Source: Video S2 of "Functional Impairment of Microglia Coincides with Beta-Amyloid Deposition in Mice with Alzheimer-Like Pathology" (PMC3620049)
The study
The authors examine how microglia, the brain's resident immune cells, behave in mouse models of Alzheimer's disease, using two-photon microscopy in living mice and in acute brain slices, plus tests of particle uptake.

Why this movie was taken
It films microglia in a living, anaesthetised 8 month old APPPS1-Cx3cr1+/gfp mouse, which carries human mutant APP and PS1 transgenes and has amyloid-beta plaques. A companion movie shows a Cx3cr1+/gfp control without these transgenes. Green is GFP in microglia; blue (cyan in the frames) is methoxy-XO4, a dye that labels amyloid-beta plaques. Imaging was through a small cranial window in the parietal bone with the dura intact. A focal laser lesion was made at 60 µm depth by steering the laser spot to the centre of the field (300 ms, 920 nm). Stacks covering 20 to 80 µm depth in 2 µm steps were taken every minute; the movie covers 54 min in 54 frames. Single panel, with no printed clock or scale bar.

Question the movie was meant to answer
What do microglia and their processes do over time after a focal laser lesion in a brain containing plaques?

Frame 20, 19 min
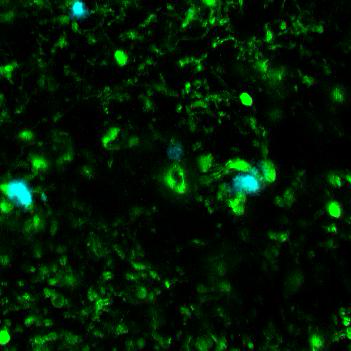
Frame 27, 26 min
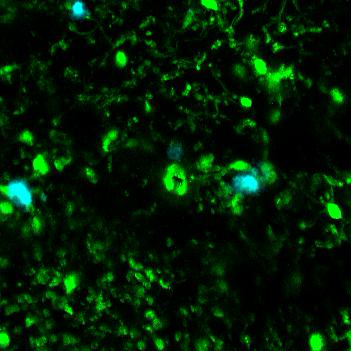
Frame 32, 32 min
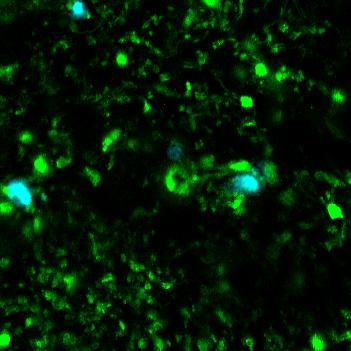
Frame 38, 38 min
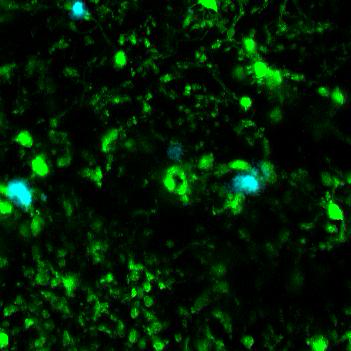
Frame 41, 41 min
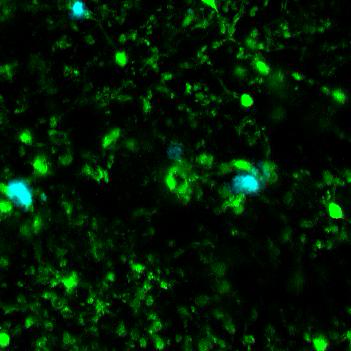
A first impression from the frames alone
A plaque-attached microglial cell makes a late, sustained arm to the injury without leaving the plaque. Seen: strands leave this cell at about 18-19 min, span most of the gap by 25-29 min, thin at 38-41 min, and form a thick or nearly continuous band from 43 to 50 min. The soma changes from chunky to a tapered crescent pointing at the lesion but stays on the plaque. Established: microglia in healthy cortex usually converge on a focal burn from all sides within tens of minutes. Inference: plaque contact delays the response or limits its size but does not abolish damage sensing, so one cell may serve the plaque and the injury together. Being the cell close to the injury could explain it equally well.

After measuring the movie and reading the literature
Plaque-side microglia send late processes to an injury
About 20 minutes after a tiny laser burn in one living mouse brain with amyloid plaques, a band of microglial processes grew towards the burn from the side where cells sit on a plaque and stayed there, while the far side showed no advance.

What cannot be tested here comes first: who owns the strands, true 3D distances, and whether the plaque or a damage signal causes what is seen. This is one band at one lesion in one mouse.

After a focal burn, healthy microglia point their processes at the damage. The paper reports that this is largely lost in plaque-bearing mice. The first reader saw a plaque cell make a late arm to the burn.

The arm is there. The weakest link of the brightest path from the plaque-edge cell to the lesion rim stays near 17 grey levels in frames 6-18, reaches 48 by frames 27-31, dips to 37 and ends at 61. None of 60 random pairs, and none of 64 directions from plaque-attached cells that point off the lesion, rises as much. A depth or brightness step occurs at frame 27, but growth starts before it.

Several results go against the reader's story. The gap was not empty: a second cell body lay in it at first and is intact in the paper's t=0 panel. Its link to the rim rises equally, although masking it does not break the path. The plaque cell becomes a crescent before the strands appear, and its lesion-side edge mostly shifts away. A lower cell on the same plaque gains in one of four lesion-ward directions, so the response may not belong to one cell.

Is the response delayed? With one rule for both movies, half-rise near the rim comes at frames 27-31 in three of eight sectors here and at frames 8-23 in all eight control sectors. It is later and narrower than in that control, in line with the paper, but from one lesion each. Five bright bodies taken as plaque-free show no growth towards the burn; only one is at similar in-plane distance and its depth is unknown. Plaque contact, distance and depth cannot be separated.

In the plaque slice movie, one plaque-attached cell already has a link to the later cluster, which strengthens from 36 to 72. That is a related case, not a new arm. Plaque-free controls also send processes.

The paper shows the band at 35 min in Fig. 1A without comment and calls the response sparse. The nearest opened later paper, PMC7189379, reports attenuated but retained lesion responses amid plaques. What is left is one cell-level example of where the remaining response arises.

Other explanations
1. The second cell body supplies a substantial part of the strands (about 35%; compatible with the best explanation). For: intact between plaque and lesion in Fig. 1A at t=0, diffuse patch at 35 min; equal rise in its link. Against: masking it does not break the crescent link; strands meet the crescent tip.
2. Focus drift reveals existing processes (about 10% as main cause). For: the step at frame 27; new somata appear elsewhere about then. Against: growth begins at frames 19-26; brightness-matched frames still differ; off-lesion directions do not rise.
3. Spontaneous remodelling (about 5%). Against: 0 of 64 off-lesion directions from plaque-attached cells in this field rise as much. Limit: nearby directions share pixels, so these are not 64 independent tests, and no unlesioned movie exists.
4. Plaque contact delays or limits the response. For: later and narrower than S1. Against or confounded: 0 of 5 bright bodies taken as plaque-free show any rise towards the lesion (changes -3.9 to +0.8). Only 1 of the 5 is at a similar in-plane distance (67 versus 62 px) and its depth is unknown, so this fits distance, depth or a field-wide loss as well.

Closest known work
Nearest opened: PMC7189379 (passages read): in vivo laser lesions in plaque-bearing mice; endogenous microglia respond at 0.88±0.4 versus 0.95±0.3 µm/min, described as attenuated, and process motion is lower near plaques. Same: a retained but reduced lesion response amid plaques. Differs: the passages do not follow a single plaque-attached cell. 
PMC3620049 (opened): same movie, pooled attenuated response.
PMC10791787 (opened, passages): plaque microglia in slices give reduced calcium responses to laser lesions; no process arm.
PMC10929239 (opened, passages): APOE4 microglia extend more slowly to ATP, lower P2RY12; no plaque-attached cell in the passages read.
A 2016 study of plaque-associated microglial motility is recalled only; searches did not find it, so it may already contain this and is not used as evidence.
Left as new: one cell-level example of where the remaining response comes from.

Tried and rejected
Depth or brightness step at frame 27 as sole cause: rejected, onset earlier. Path only through the neighbouring body: rejected by masking. Lateral drift: negligible. Corridor brightness as an arm measure: misleading, since the second cell fills the corridor in frames 1-5. First control set lay outside the plaque zone; replaced by 64 directions from plaque-attached cells. First timing comparison used different thresholds for the two movies; replaced by a half-rise rule, which makes the delay look larger than my first estimate. In four sectors here (90-225 degrees) signal falls, so the half-rise value of frame 5 there is meaningless, and the 270 sector changes little (43 to 52). Lower plaque cell as a sustained second arm: mixed. Whether the plaque channel is one fixed overlay: inconclusive, so "stays on the plaque" cannot exclude depth drift.

